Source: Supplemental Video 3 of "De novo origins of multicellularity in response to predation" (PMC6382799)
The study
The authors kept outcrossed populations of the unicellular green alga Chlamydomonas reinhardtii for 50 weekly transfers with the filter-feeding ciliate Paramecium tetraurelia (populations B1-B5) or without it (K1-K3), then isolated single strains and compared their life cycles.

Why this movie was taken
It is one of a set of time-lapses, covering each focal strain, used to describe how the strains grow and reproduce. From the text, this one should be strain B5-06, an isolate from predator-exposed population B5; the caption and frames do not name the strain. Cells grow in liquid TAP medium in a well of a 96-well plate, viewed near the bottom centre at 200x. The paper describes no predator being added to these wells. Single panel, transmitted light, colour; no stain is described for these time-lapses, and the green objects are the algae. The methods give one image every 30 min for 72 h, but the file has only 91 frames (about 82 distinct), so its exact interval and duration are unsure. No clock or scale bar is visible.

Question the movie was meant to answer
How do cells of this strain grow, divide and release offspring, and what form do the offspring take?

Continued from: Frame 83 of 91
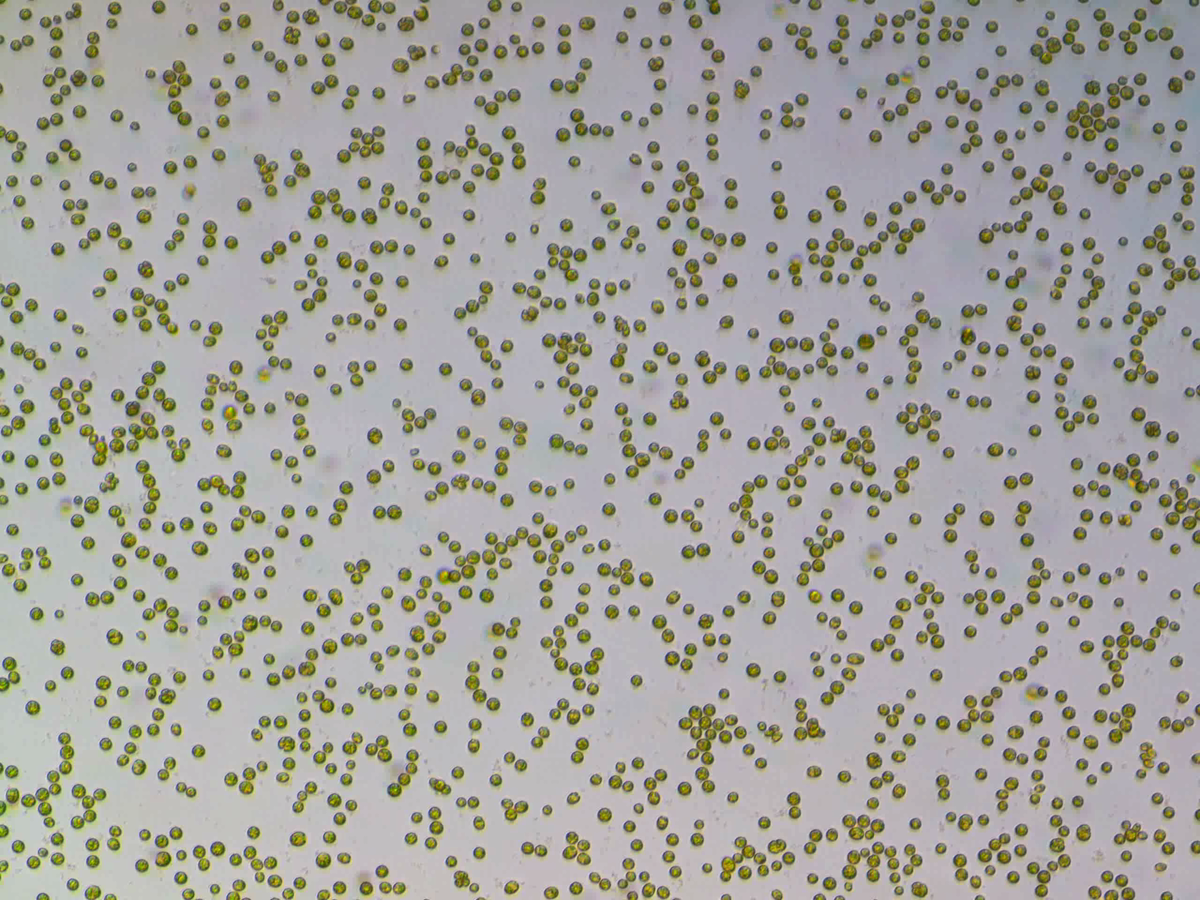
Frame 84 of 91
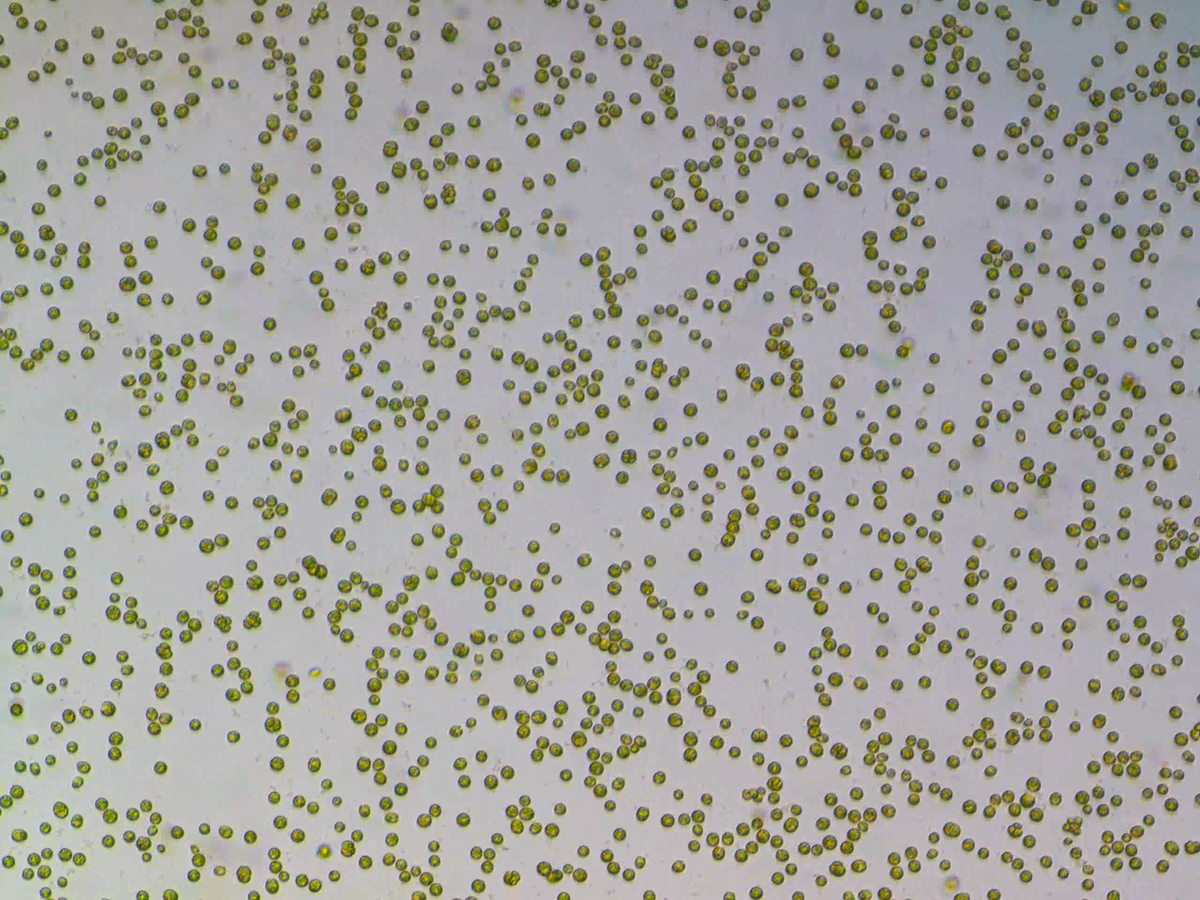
The cells remain mostly growing free singles, with no field-wide burst of daughters, but a fourth round of division may be starting in a few of them. A loose bunch of roughly eight small, similar-sized cells now lies at the right edge, where mid-sized cells lay one step earlier. Unlike the mixed-size groups I put down to crowding, these could be sisters from one mother, just hatched and not yet dispersed. No mother was seen opening there, so small cells gathering by chance remains possible.

A handful of cells in the right half are again notched or two-lobed, no clearly more common than before, so most of the population has probably not yet committed to division. Overall number is about unchanged, and cells of all sizes have changed neighbours again. Even large cells therefore still lack a firm hold on the floor, whether flagella or a current moves them.

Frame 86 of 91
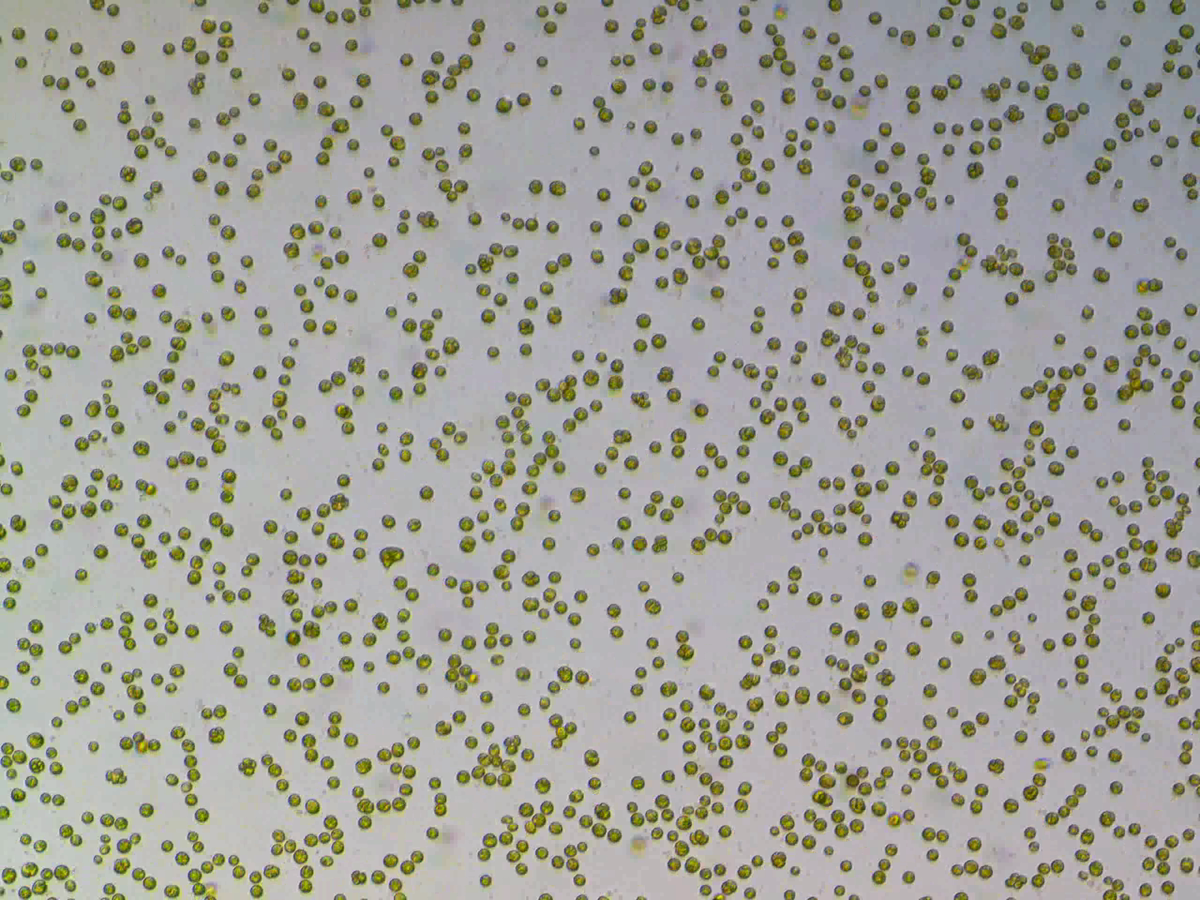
A fourth round of multiple fission now looks more likely to have begun, though only in a minority of cells. Notched or two- to four-lobed cells are somewhat more common in the right half than before, and one rounded cluster near the lower-left edge shows several lobes packed together, as expected of daughters still inside a mother wall. A bunch of distinctly small cells has also appeared toward the upper right, with a smaller one below it. These are probably newly hatched sisters, but no mother was followed to either site, so chance gathering remains possible.

The earlier right-edge bunch lost its grouping within one step, which fits freshly hatched daughters dispersing. A long row of mostly mid-sized cells also formed and broke up, so contact alone binds cells poorly. Total number is nearly unchanged and most cells are still round, growing singles that change places, so any new wave has yet to add many offspring.

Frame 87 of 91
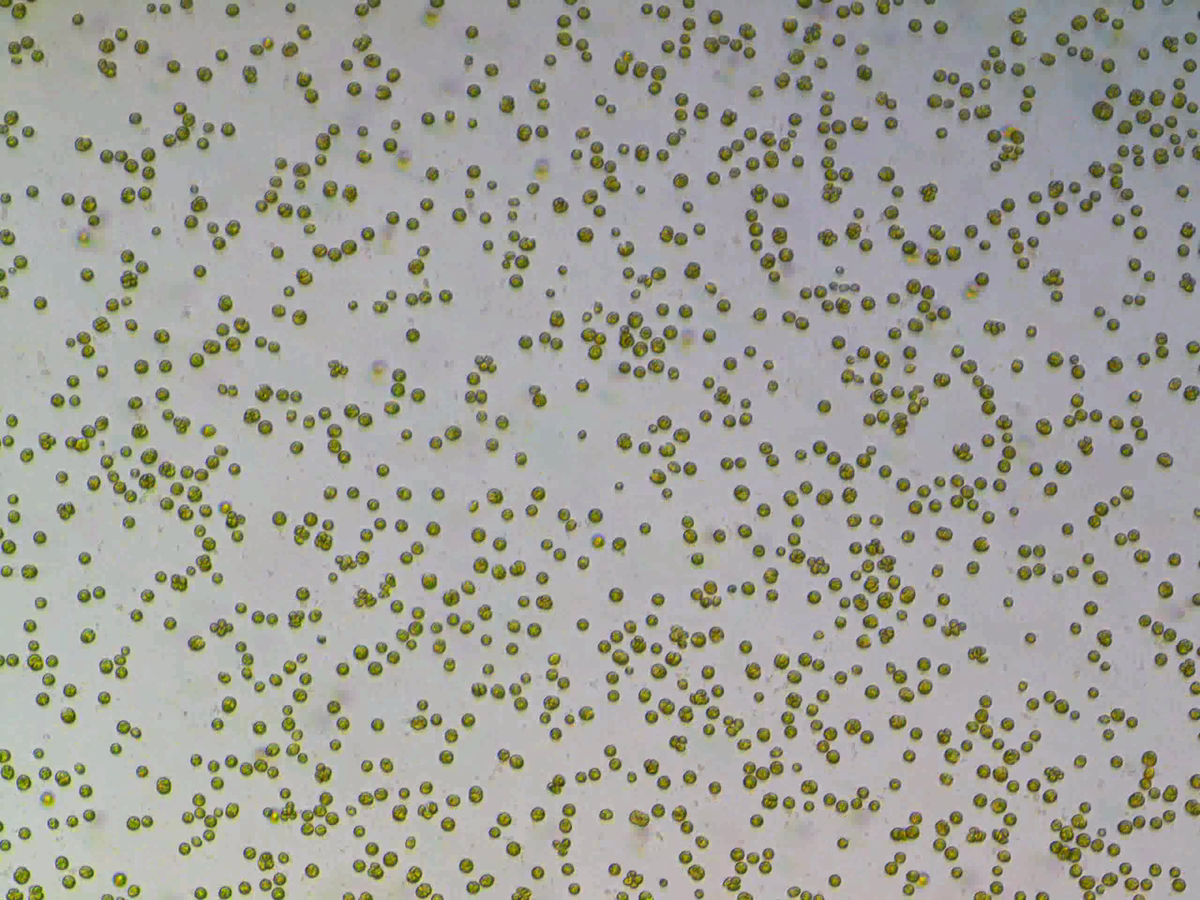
The fourth round of multiple fission is gaining ground, now mostly as cleavage and the first loosening of mothers rather than a burst of free daughters. In the right half, cells with about four bulging lobes are somewhat more common than one step earlier, and similar ones are scattered elsewhere. Some are compact, as expected of daughters still inside a mother wall; others have lobes standing apart, the stage that preceded dispersal in earlier hatchings. Chance contact between small cells could mimic a few of these.

Four very small, similar-sized cells lie close together toward the upper right, probably sisters just released, though their mother was not followed. They look pale and narrow, so they may be in poor condition or lying on edge.

The previous small-cell bunches can no longer be identified, consistent with dispersal. Total number dips by about a tenth, so some cells left the floor, and most of those remaining are round singles. Lobed cells change places too, probably carried by a current, since dividing cells normally lack working flagella.

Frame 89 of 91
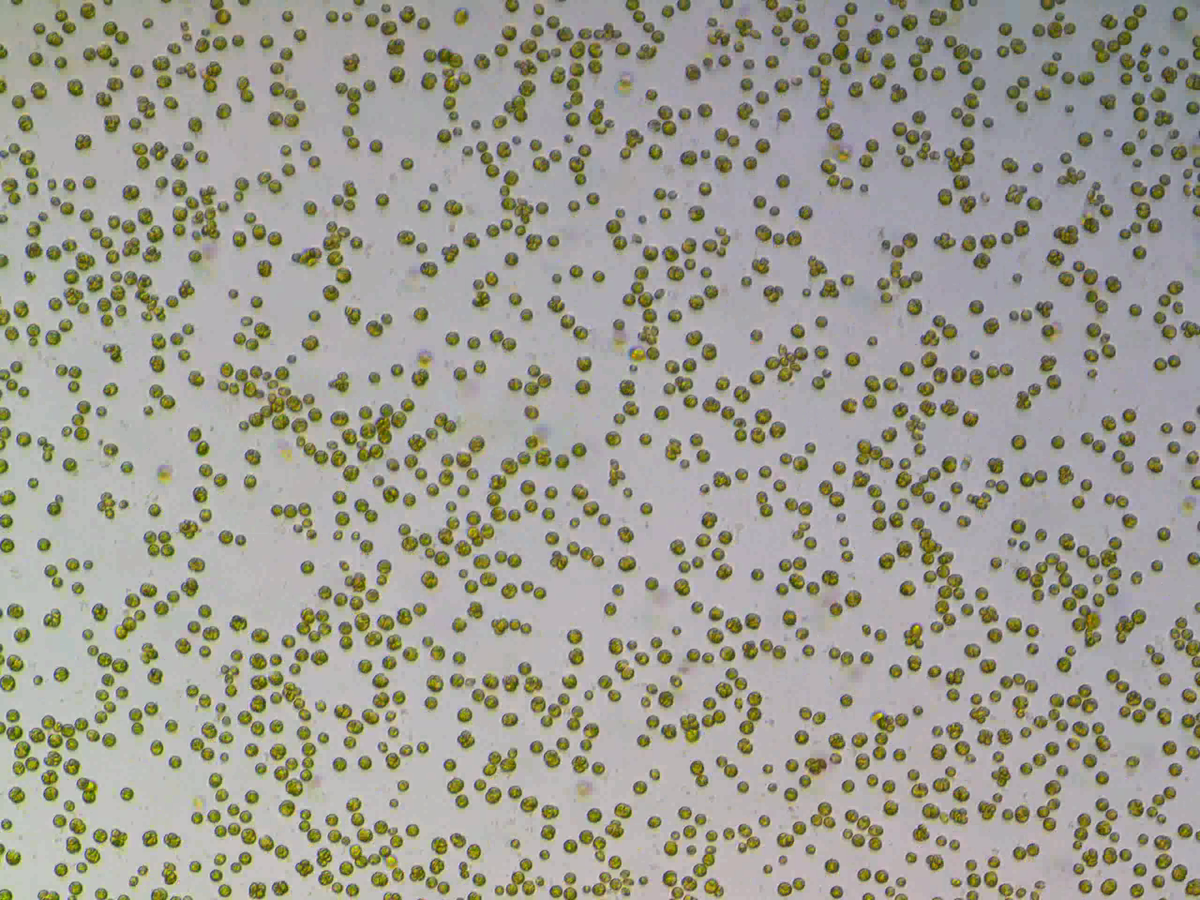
The fourth round of multiple fission has moved from cleavage into early release, so the tentative start I reported now looks sound. Four-lobed mothers are common across the field. In the right half, several loose bunches of about four to eight small, similar-sized cells now sit among intact mothers and large, uncleaved singles. Tightly packed and gaping groups occur side by side, as expected if mother walls are opening at different times, although no single mother can be followed through hatching.

Cell number also rises noticeably over these two steps. Release probably contributes, but many of the added cells are mid-sized or large, and the formerly sparse left side has filled in, so sinking or drifting from elsewhere must explain part of the gain.

Cells and lobed mothers alike still change places. The small bunches do not persist recognisably from step to step, which fits daughters separating soon after release rather than staying as stable clusters, though reshuffling makes their fate uncertain.

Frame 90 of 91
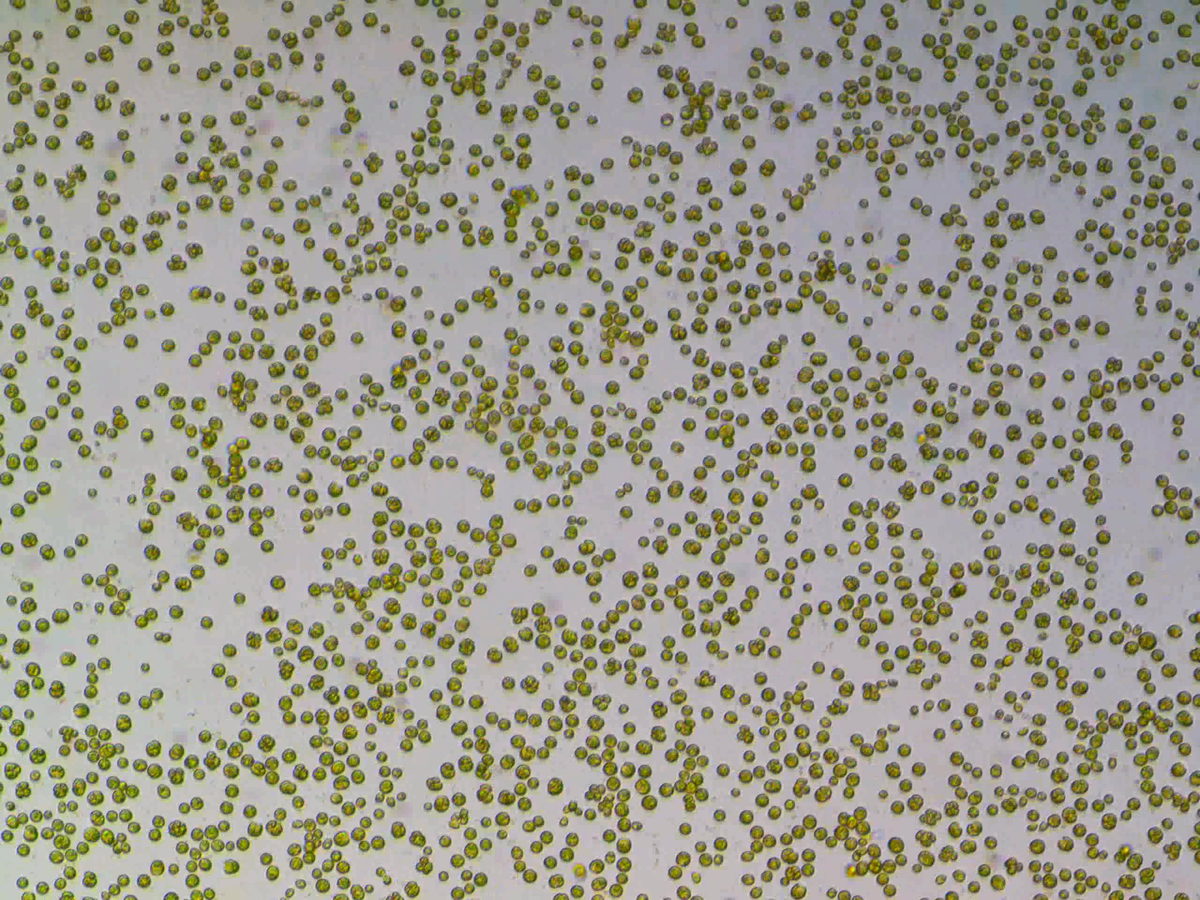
The fourth round of multiple fission continues, with many mothers cleaved but still unhatched, while more cells gather on the floor. Total number rises again in a single step, most obviously in the right half, where the open spaces fill in. Hatching cannot be the main source, because most of the added cells are mid-sized, large or already lobed rather than small daughters. They probably sank or were carried in from elsewhere. In Chlamydomonas, cells resorb their flagella before dividing, so heavy mothers that can no longer swim would be expected to settle, although a current pooling cells here would look the same.

Compact mothers with about four lobes are now more common among round, uncleaved cells, so division remains staggered. A few loose groups of small cells toward the upper right and right edge are probably recent sisters, but none can be matched to an earlier group. Release therefore still lags behind cleavage, and I see no stable multicellular cluster forming.

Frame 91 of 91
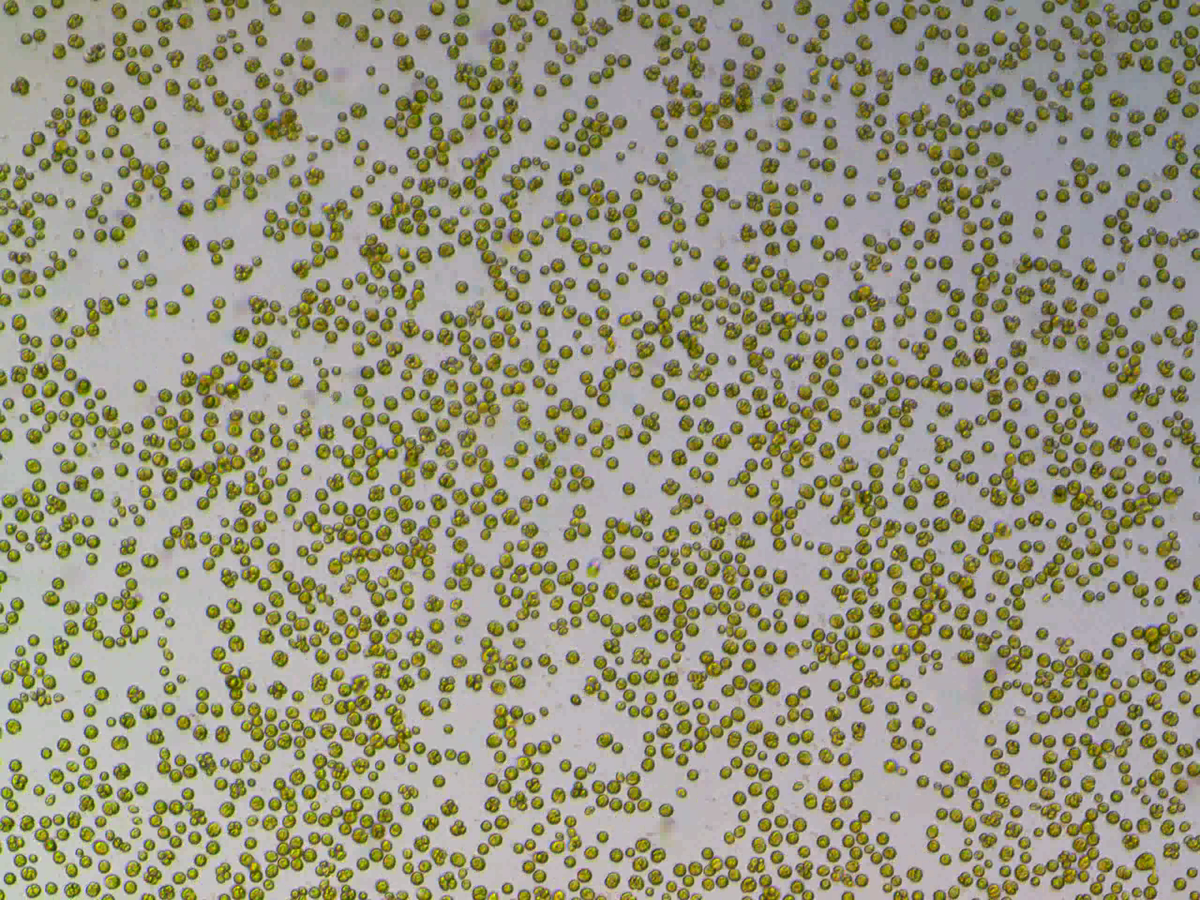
The movie ends with the fourth round of multiple fission unfinished: many mothers have cleaved, but few have released daughters. Mothers with about four lobes are common across the field, some compact and others with lobes bulging apart, beside round, uncleaved cells. The round is therefore still staggered, and its final yield is not seen.

Cell number rises again by about a sixth, and fairly evenly across the field. Most added cells are mid-sized, large or already lobed, so they were probably carried or sank in. Open patches close in some places and appear in others, and lobed mothers are rearranged too, which favours a current over swimming as the main mover.

Over the whole movie, this isolate mostly grows as single cells, cleaves inside the mother and releases small single offspring. Several groups kept their daughters through growth, and the rosette into the next division, before separating, but none was followed as a lasting multicellular form. Rearrangement between frames could have hidden rare ones.

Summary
These Chlamydomonas cells enlarge, divide several times inside the mother wall, then mostly separate into small single cells. I give times as frames because the interval is uncertain. About 20-25 cells lay on the floor early on, about 140 by frame 13 in the first burst and near 115 at frame 18. A second, staggered round (frames 30-42) took the count from about 180 to a peak near 470 and then about 400. After a dip to about 210 at frame 51, probably cells leaving the floor, a third brought it from nearly 700 at frame 57 to almost 1,600 at frame 66. Numbers then eased and cells grew as singles with few dividing mothers (71-83). A fourth round probably began around frames 84-87 and was unfinished at frame 91, with many four-lobed mothers unreleased among nearly 2,000 cells. Through frame 57 many of the largest cells held their place while small ones moved; between frames 58 and 66 that hold was lost, and later nearly everything was rearranged, including lobed mothers. Exchange with the medium means counts are not pure division rates. Several anchored groups kept their daughters through growth before separating, most clearly the rosette (cleaved around frames 16-21, apart by 61).

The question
The movie answers this partly. Growth and division are clear: single cells enlarge about two- to threefold in the first round, become lobed in place and yield small offspring. Offspring appear mostly as free single cells (frames 18, 42, 69). The best release evidence is the right-hand cell opening at frame 17, the central clusters giving way to scattered small cells at frames 43-45, and the two lower-right clusters at frames 57-61. Delayed separation is also real: the lower-centre cluster, the group of four, the central pair's daughters and the rosette of about eight all enlarged while together, and the rosette's cells divided in place before it broke up. They are few in number, but they are among the few lineages anchored well enough to follow, so retention may be commoner than counts of singles suggest. No lasting multicellular form was followed. Other work on the same populations classed all eight B5 isolates it tested as multicellular (PMC5790280), so if this is B5-06, its mostly single offspring here are a mild form at best. Hatching falls between frames, walls and flagella are not resolved, and late rearrangement could hide clusters. The four-lobed groups at frame 91 have unknown fates.

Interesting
1. Division came in waves without full synchrony: small cells surged near frames 10-13, 30-34 and 55-66, with a growth gap at 71-83. This could reflect a shared starting state, a light cycle or a size threshold for division. I am confident of the waves, not the cause, since arrivals also alter counts. Tracking trapped single cells under constant and cycled light would test it.

2. Several groups kept their daughters together while they grew, as many neighbours released singles; the rosette did so into the next division. Delayed hatching, excess matrix or incomplete separation could explain it. I am sure of the retention and unsure of the mechanism. Wall staining, added hatching enzyme, and re-isolating rosettes to see whether the trait is inherited would distinguish these.

3. Large cells held their places before division in early rounds, but not once the floor carried more than about 800 cells. Another movie of the set (Supplemental Video 1) loses the same hold as its count passes several hundred, which suggests density matters: stirring by swimmers, crowding or flow set up by the dense culture. Flagellar resorption, weight or adhesion may explain the early hold. I am confident of the change, not its cause. Fast imaging of flagella, with inert beads to reveal flow, would test it.

